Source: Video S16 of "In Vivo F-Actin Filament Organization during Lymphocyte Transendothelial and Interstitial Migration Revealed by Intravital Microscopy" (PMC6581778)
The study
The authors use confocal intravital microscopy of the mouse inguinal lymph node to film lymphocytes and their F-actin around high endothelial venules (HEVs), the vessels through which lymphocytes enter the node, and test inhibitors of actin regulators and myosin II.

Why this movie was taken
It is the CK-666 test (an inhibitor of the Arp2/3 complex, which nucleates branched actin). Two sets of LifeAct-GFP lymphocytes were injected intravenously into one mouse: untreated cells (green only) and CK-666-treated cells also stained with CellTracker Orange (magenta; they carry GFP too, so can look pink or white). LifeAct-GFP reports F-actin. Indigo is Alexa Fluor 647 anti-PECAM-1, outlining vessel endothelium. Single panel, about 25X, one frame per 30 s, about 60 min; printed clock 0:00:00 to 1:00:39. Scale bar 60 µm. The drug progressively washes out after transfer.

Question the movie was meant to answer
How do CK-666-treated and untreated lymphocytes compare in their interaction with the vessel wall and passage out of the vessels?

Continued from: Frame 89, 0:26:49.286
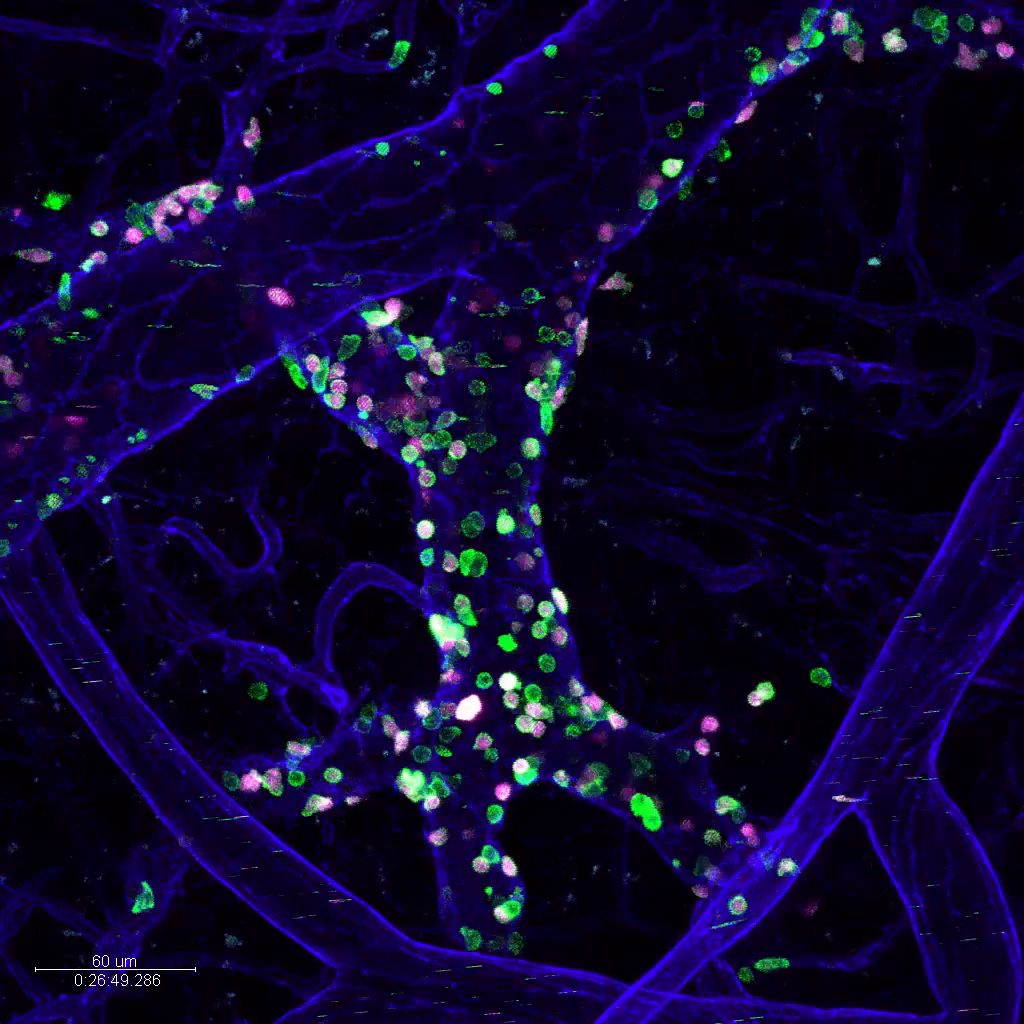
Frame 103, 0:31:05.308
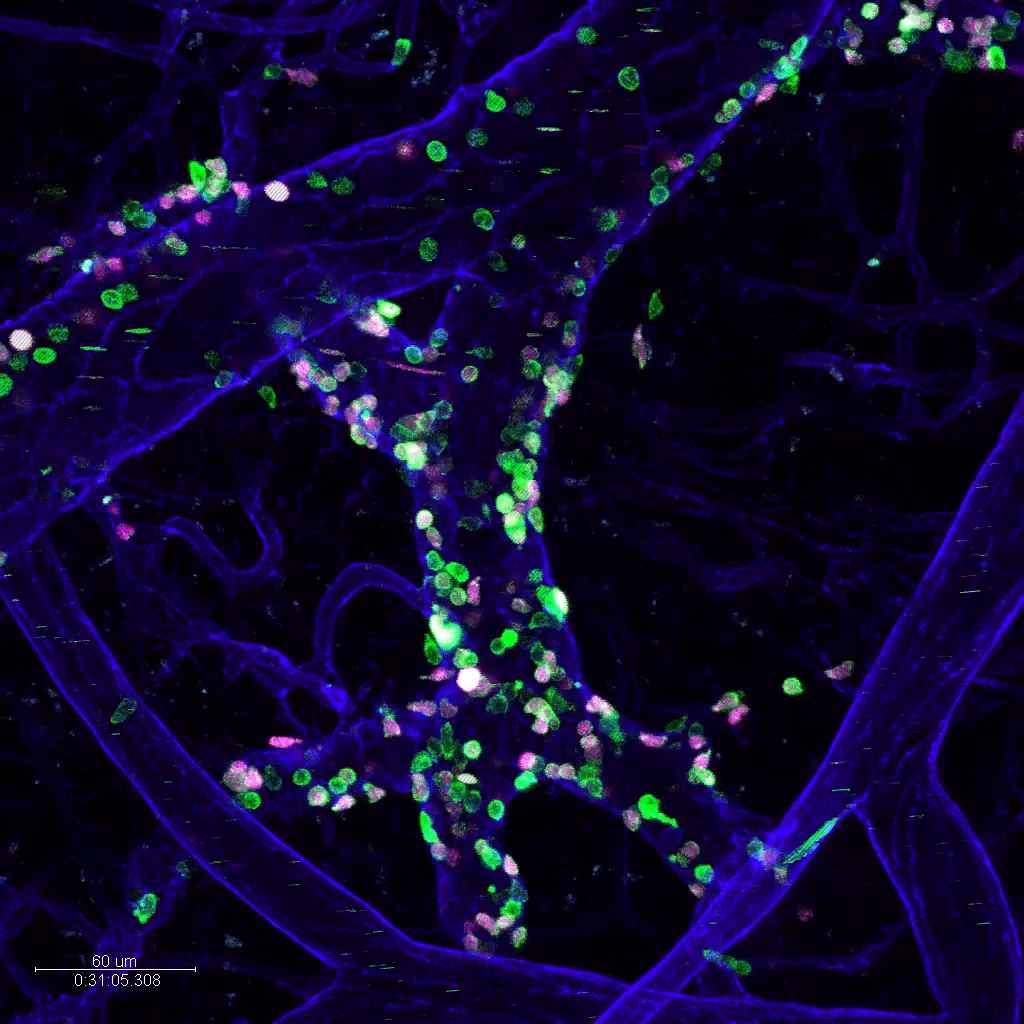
A CK-666-treated lymphocyte now migrates freely after leaving the HEV. The one that came through the wall near the trunk mouth drifts only about 5 µm over the first two minutes, then lengthens and travels roughly 20 µm beside an elongated untreated cell going the same way. At about 12 µm/min, both fit interstitial crawling, although a faint capillary cannot be excluded. Outside the side branch, an elongated treated cell now sits beyond the bright treated one it had been touching. If it is the same cell, it overtook its neighbour and covered about 33 µm. Along a small tributary of the wide vessel, another elongated treated cell advances with an untreated cell close behind, inside or beside that vessel. Partial inhibition, washout or Arp2/3-independent motility could explain this mobility.

Within the trunk, the branch-point cell (or pair) stays nearly still until about 29:30, then moves roughly 10 µm toward the wide vessel, while the elongated wall cell remains put. Immobility is therefore reversible in at least one case. The lobed untreated cell has also stalled, extending a long process. Evenly bright treated profiles spaced along the wide vessel suggest continued release into flow.

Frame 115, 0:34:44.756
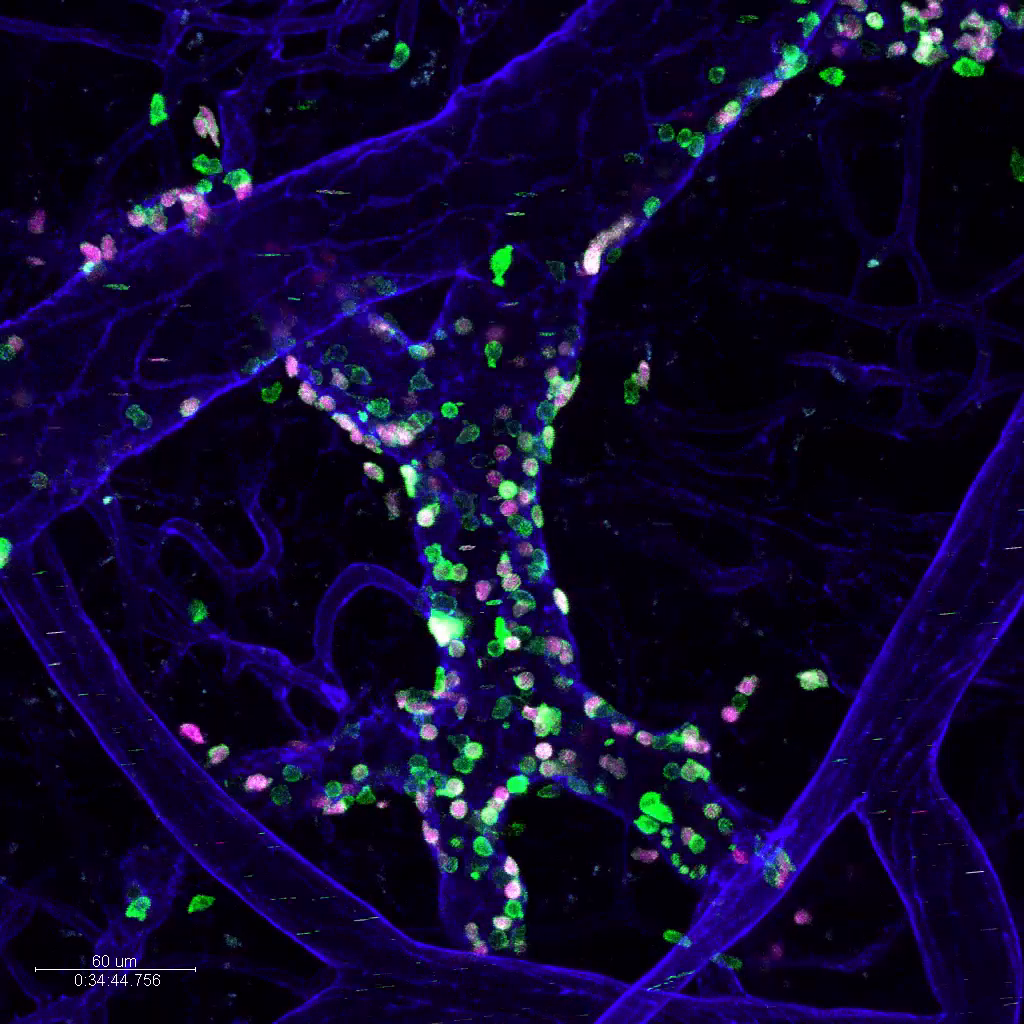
CK-666-treated lymphocytes are now moving away from vessel walls at several places. Beside the wedge, one appears at the wall and shifts roughly 8 µm outward in just over a minute, another good candidate for a treated crossing, although the passage itself is not resolved. Another travels steadily about 35 µm along the lower side branch and past its end, near 10 µm/min, consistent with crawling. Outside the wide vessel, an untreated cell moves about 30 µm from the wall cluster, followed by a stretched treated cell. That cluster is therefore probably an exit site as well as a place of rolling release, although a small vessel could carry them.

The pair beyond the trunk mouth differs: the untreated cell covers about 34 µm and passes its treated neighbour, which slows to about 3 µm/min. Treated cells thus range from slow to normal-looking, probably through partial block, washout or Arp2/3-independent motility.

Inside the HEV, the branch-point treated cell (or pair), which had just begun to move, is gone from the junction within one stack of 31:05. That is too fast for crossing, so it probably detached, and even long arrest on the endothelium can fail. The lobed untreated cell retracts its long process but stays put, while brief bead rows of both kinds indicate continued rolling.

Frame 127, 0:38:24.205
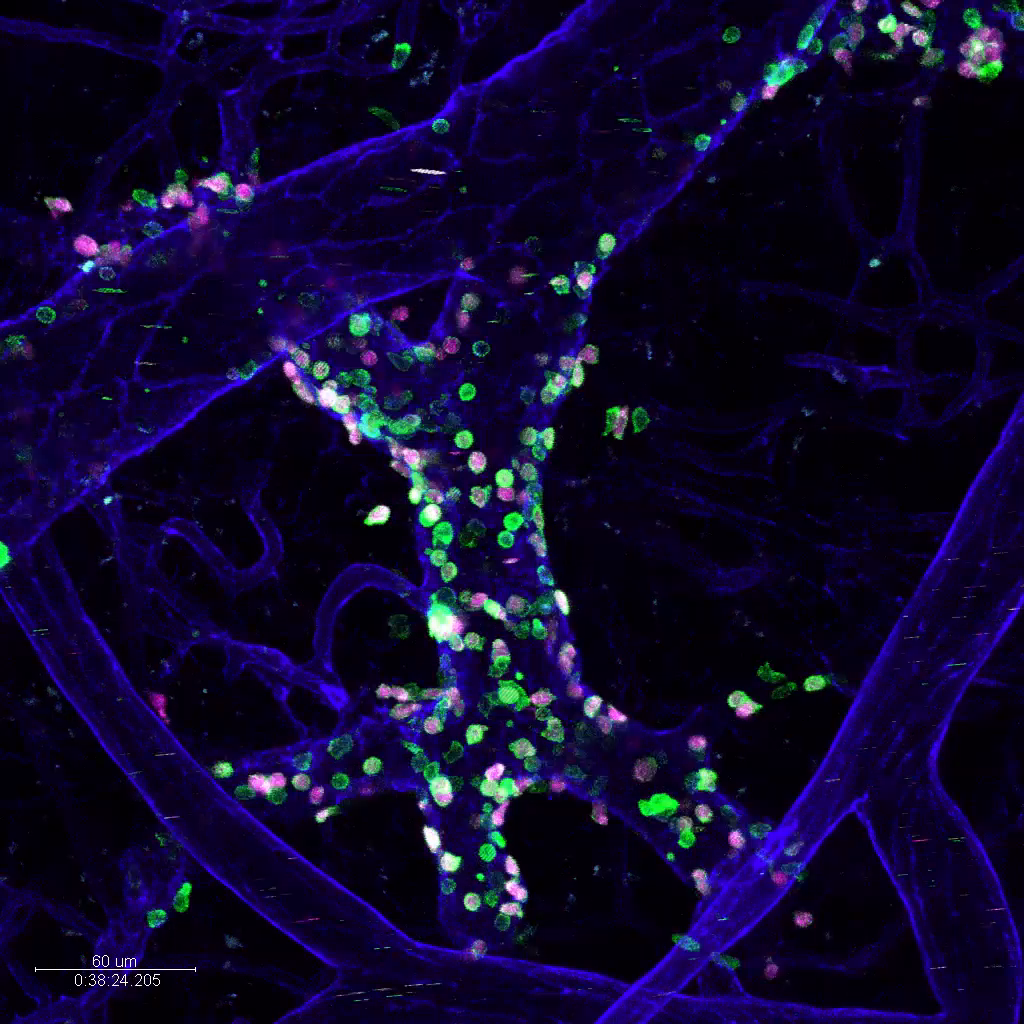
CK-666-treated and untreated lymphocytes are now leaving the side branch by a shared route. At least one untreated cell slips past its wall and travels about 20 µm in little over a minute. A treated cell with bright GFP follows more slowly, about 13 µm in two minutes, roughly 6 µm/min, and ends beside another treated cell already outside. This fits crossing and crawling through a common exit site. But the PECAM-1 outline curves out toward the same route, so a small side vessel remains possible.

Treated motility looks intermittent rather than lost. The cell past the end of the lower side branch holds still for about two minutes, then moves roughly 16 µm in the next two and elongates. Beside the wedge, a treated cell outside the wall shifts about 15 µm, roughly parallel to the vessel. Beyond the trunk mouth, the treated cell drifts at about 5 µm/min, flanked by two untreated cells.

Inside the HEV, the elongated treated wall cell stays put, as does the lobed untreated cell despite reshaping, so stalling still isn't specific to treatment. A brief line of bright treated profiles in the wide vessel indicates continued transport in flow.

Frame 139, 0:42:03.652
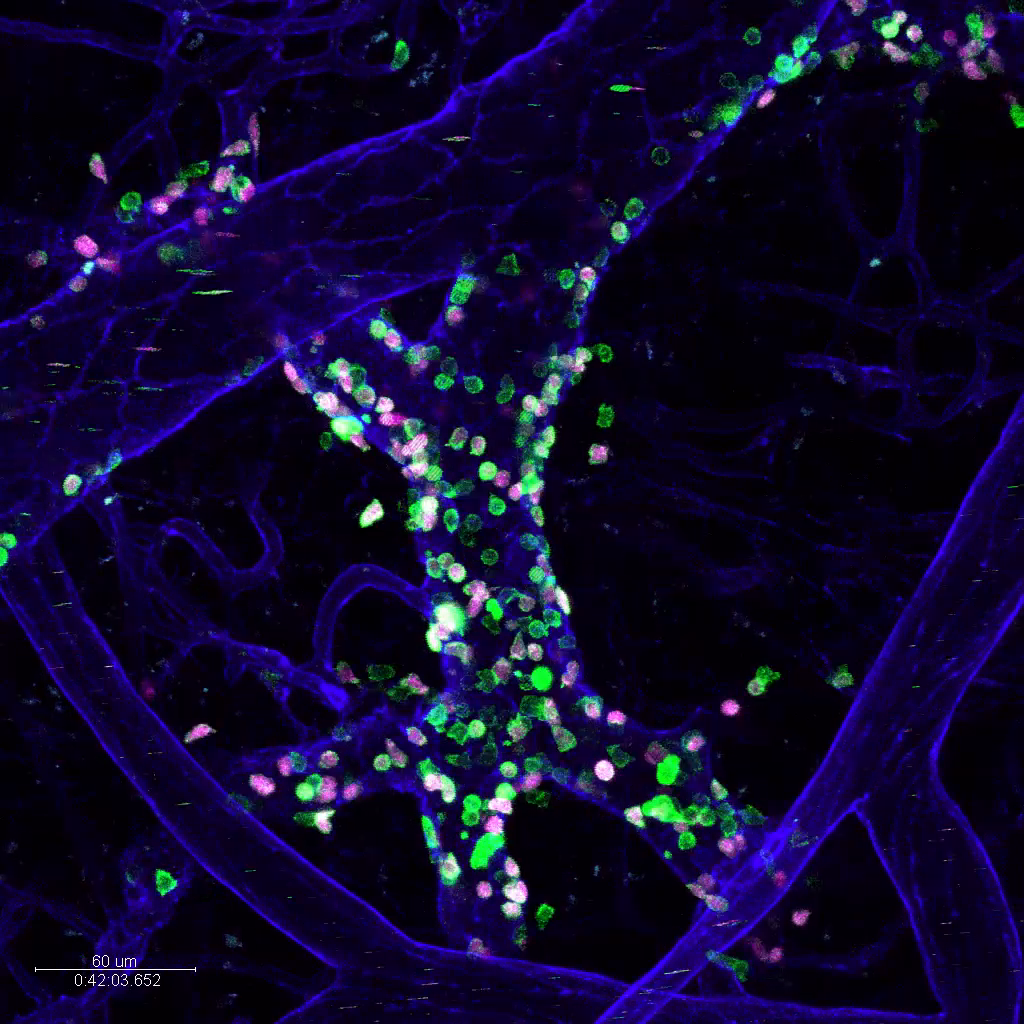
Both populations keep dispersing outside the vessels, with CK-666-treated cells moving in bursts. Beyond the trunk mouth, one treated cell stretches and covers about 12 µm in the first two minutes, then rounds up, ending slightly nearer the HEV. That switch fits loss of polarity rather than permanent immobility, though untreated cells also pause, so it isn't proof of a drug effect. Outside the side branch, the treated cell with bright GFP advances about 10 µm and catches up with an untreated cell, which makes no outward progress; another treated cell behind them does not move, and the one past the lower branch's end also stays put. Speed there does not follow treatment.

The cluster along the wide vessel's far wall spreads outward, and elongated treated cells now lie 15–20 µm from it. This strengthens the case for an exit site, although an adjoining capillary could carry some.

Inside the HEV, the elongated treated wall cell remains stalled. The lobed untreated "cell" in the side branch now resolves into two bright bodies, so I may have been following two touching cells, unless another joined. Evenly spaced treated profiles briefly cross the wide vessel, again fitting transport in flow.

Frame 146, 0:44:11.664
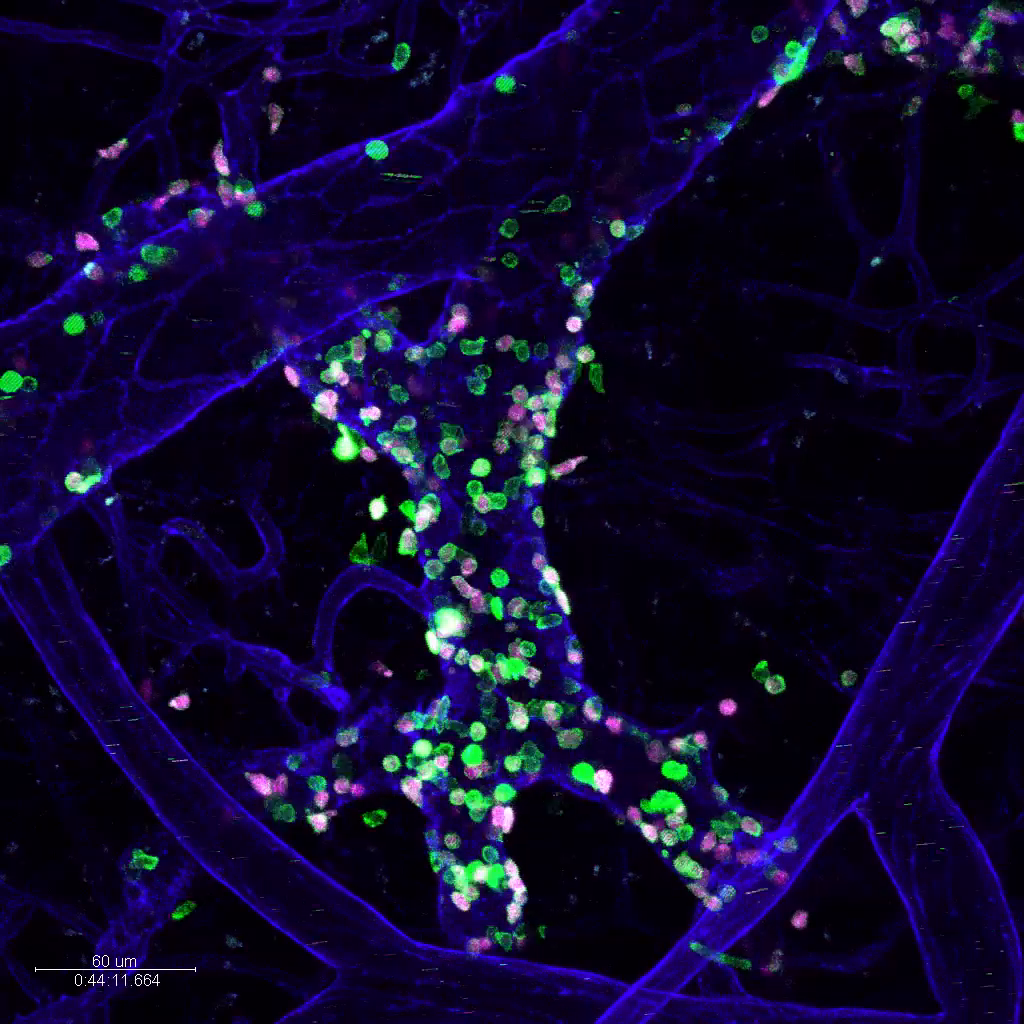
Lymphocyte exit continues, with CK-666-treated cells still switching between rest and polarized movement. Beyond the trunk mouth, the treated cell that had rounded up stays still for over a minute, then stretches and moves about 11 µm back toward the HEV wall in the last minute. It has evidently kept the ability to repolarize, but its heading is not outward. Another, past a lower branch's end, covers about 14 µm, mostly within one minute. Treated cells also lie farther from the wide vessel's far wall, about 35 µm at most, though capillaries there remain a possible route.

Untreated cells newly appear outside the opposite trunk wall, where two spiky ones emerge beside a bright cell and then move off, and another appears between two lower branches. They probably crossed nearby, but could have entered from another depth.

Inside the HEV, the elongated treated wall cell remains stalled. Spaced round untreated profiles appear in the wide vessel, vanish and reappear, probably a few released cells in flow or rolling, caught at successive focal planes.

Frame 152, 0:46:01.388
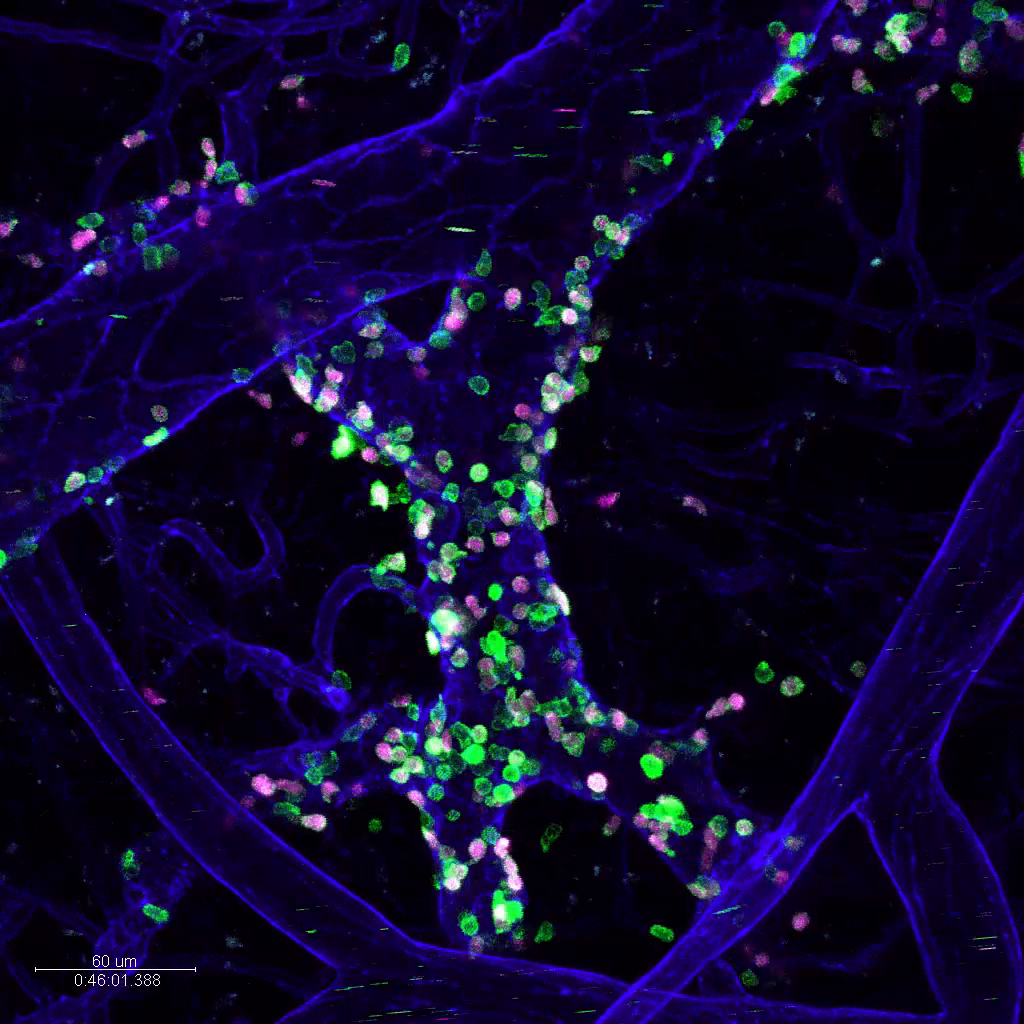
CK-666-treated lymphocytes now join the side-branch exit route in sequence. In about the last 40 s, one treated cell stretches from the branch's edge and advances roughly 9 µm to touch a treated cell already outside. This is a good candidate for crossing, though the possible side vessel there still prevents certainty.

Beyond the trunk mouth, the treated cell heading inward reaches the HEV wall and slides along it, while another ends about 17 µm out in under a minute. That is fast for crawling, so partial recovery or passage in a faint capillary could explain it. An untreated cell outside the opposite wall also shifts back toward the vessel, so inward movement isn't specific to treatment.

Inside the trunk and wedge, the number of held cells barely changes, so the losses to tissue and to the stream are still being balanced by new capture. Streaks of both populations in the wide vessel fit continued release of loosely held cells. The elongated treated wall cell stays arrested.

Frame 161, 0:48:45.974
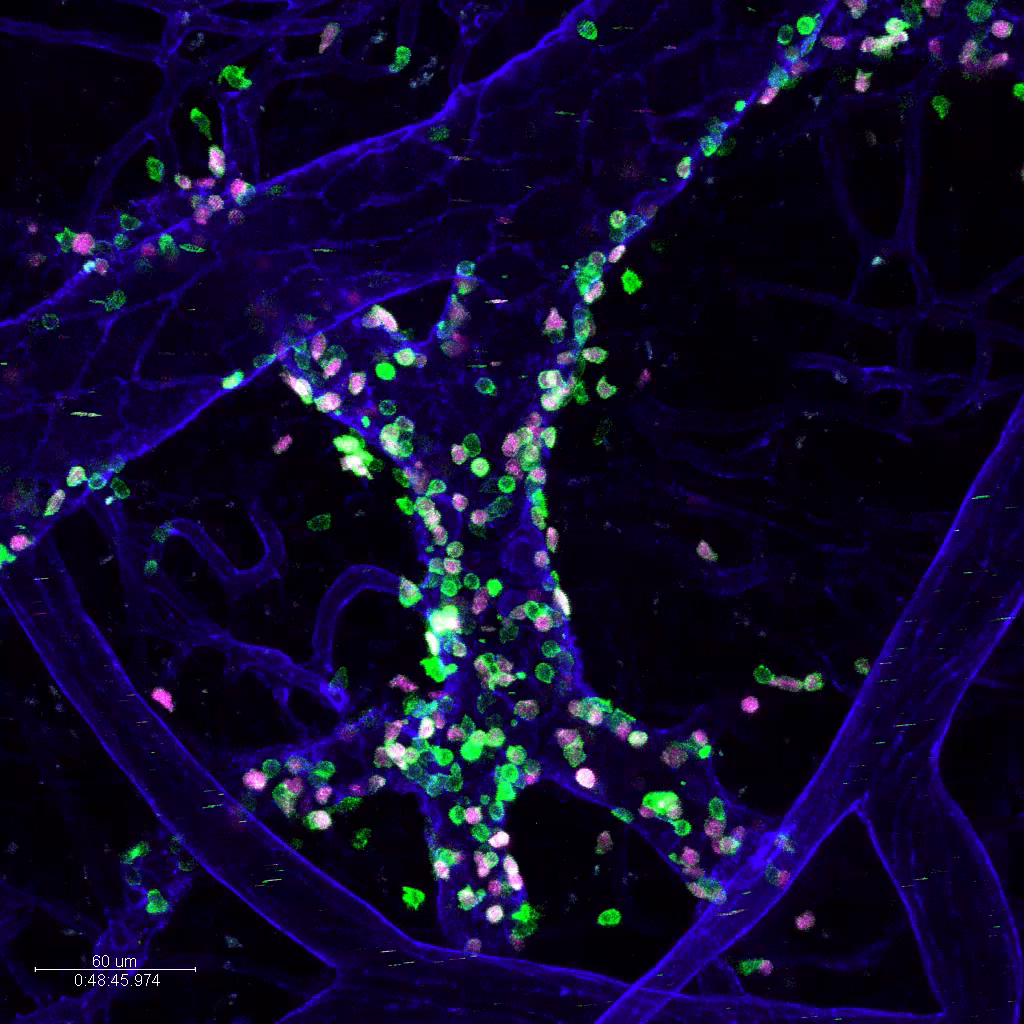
CK-666-treated lymphocytes now show sustained travel outside the HEV, not only bursts. Beyond the trunk mouth, the treated cell that had seemed fast for a crawler moves steadily outward another 35 µm, about 13 µm/min, then dims, probably leaving the imaged depth. That pace favours crawling over flow in a capillary. A second covers about 18 µm. Just below the trunk mouth, a treated cell pulls out of the wall: a thin process still joins it to the vessel at about 47:50 and has let go in the next stack, as expected at the end of a crossing. In the side-branch route, one of two neighbouring treated cells passes the other and ends 20–27 µm farther out, between an untreated cell and a third treated one. Washout, incomplete block or Arp2/3-independent motility could explain this.

Untreated cells do much the same: one moves about 31 µm away outside the opposite trunk wall, at about 11 µm/min, and another appears just outside the wide vessel near the trunk mouth, probably after crossing. Several spread beyond its far wall.

Inside the trunk, cells thin along the centre and crowd at the walls without a fall in total. A spiky untreated cell shifts about 22 µm toward the wall in the last 75 s, probably crawling, while the elongated treated wall cell remains arrested.

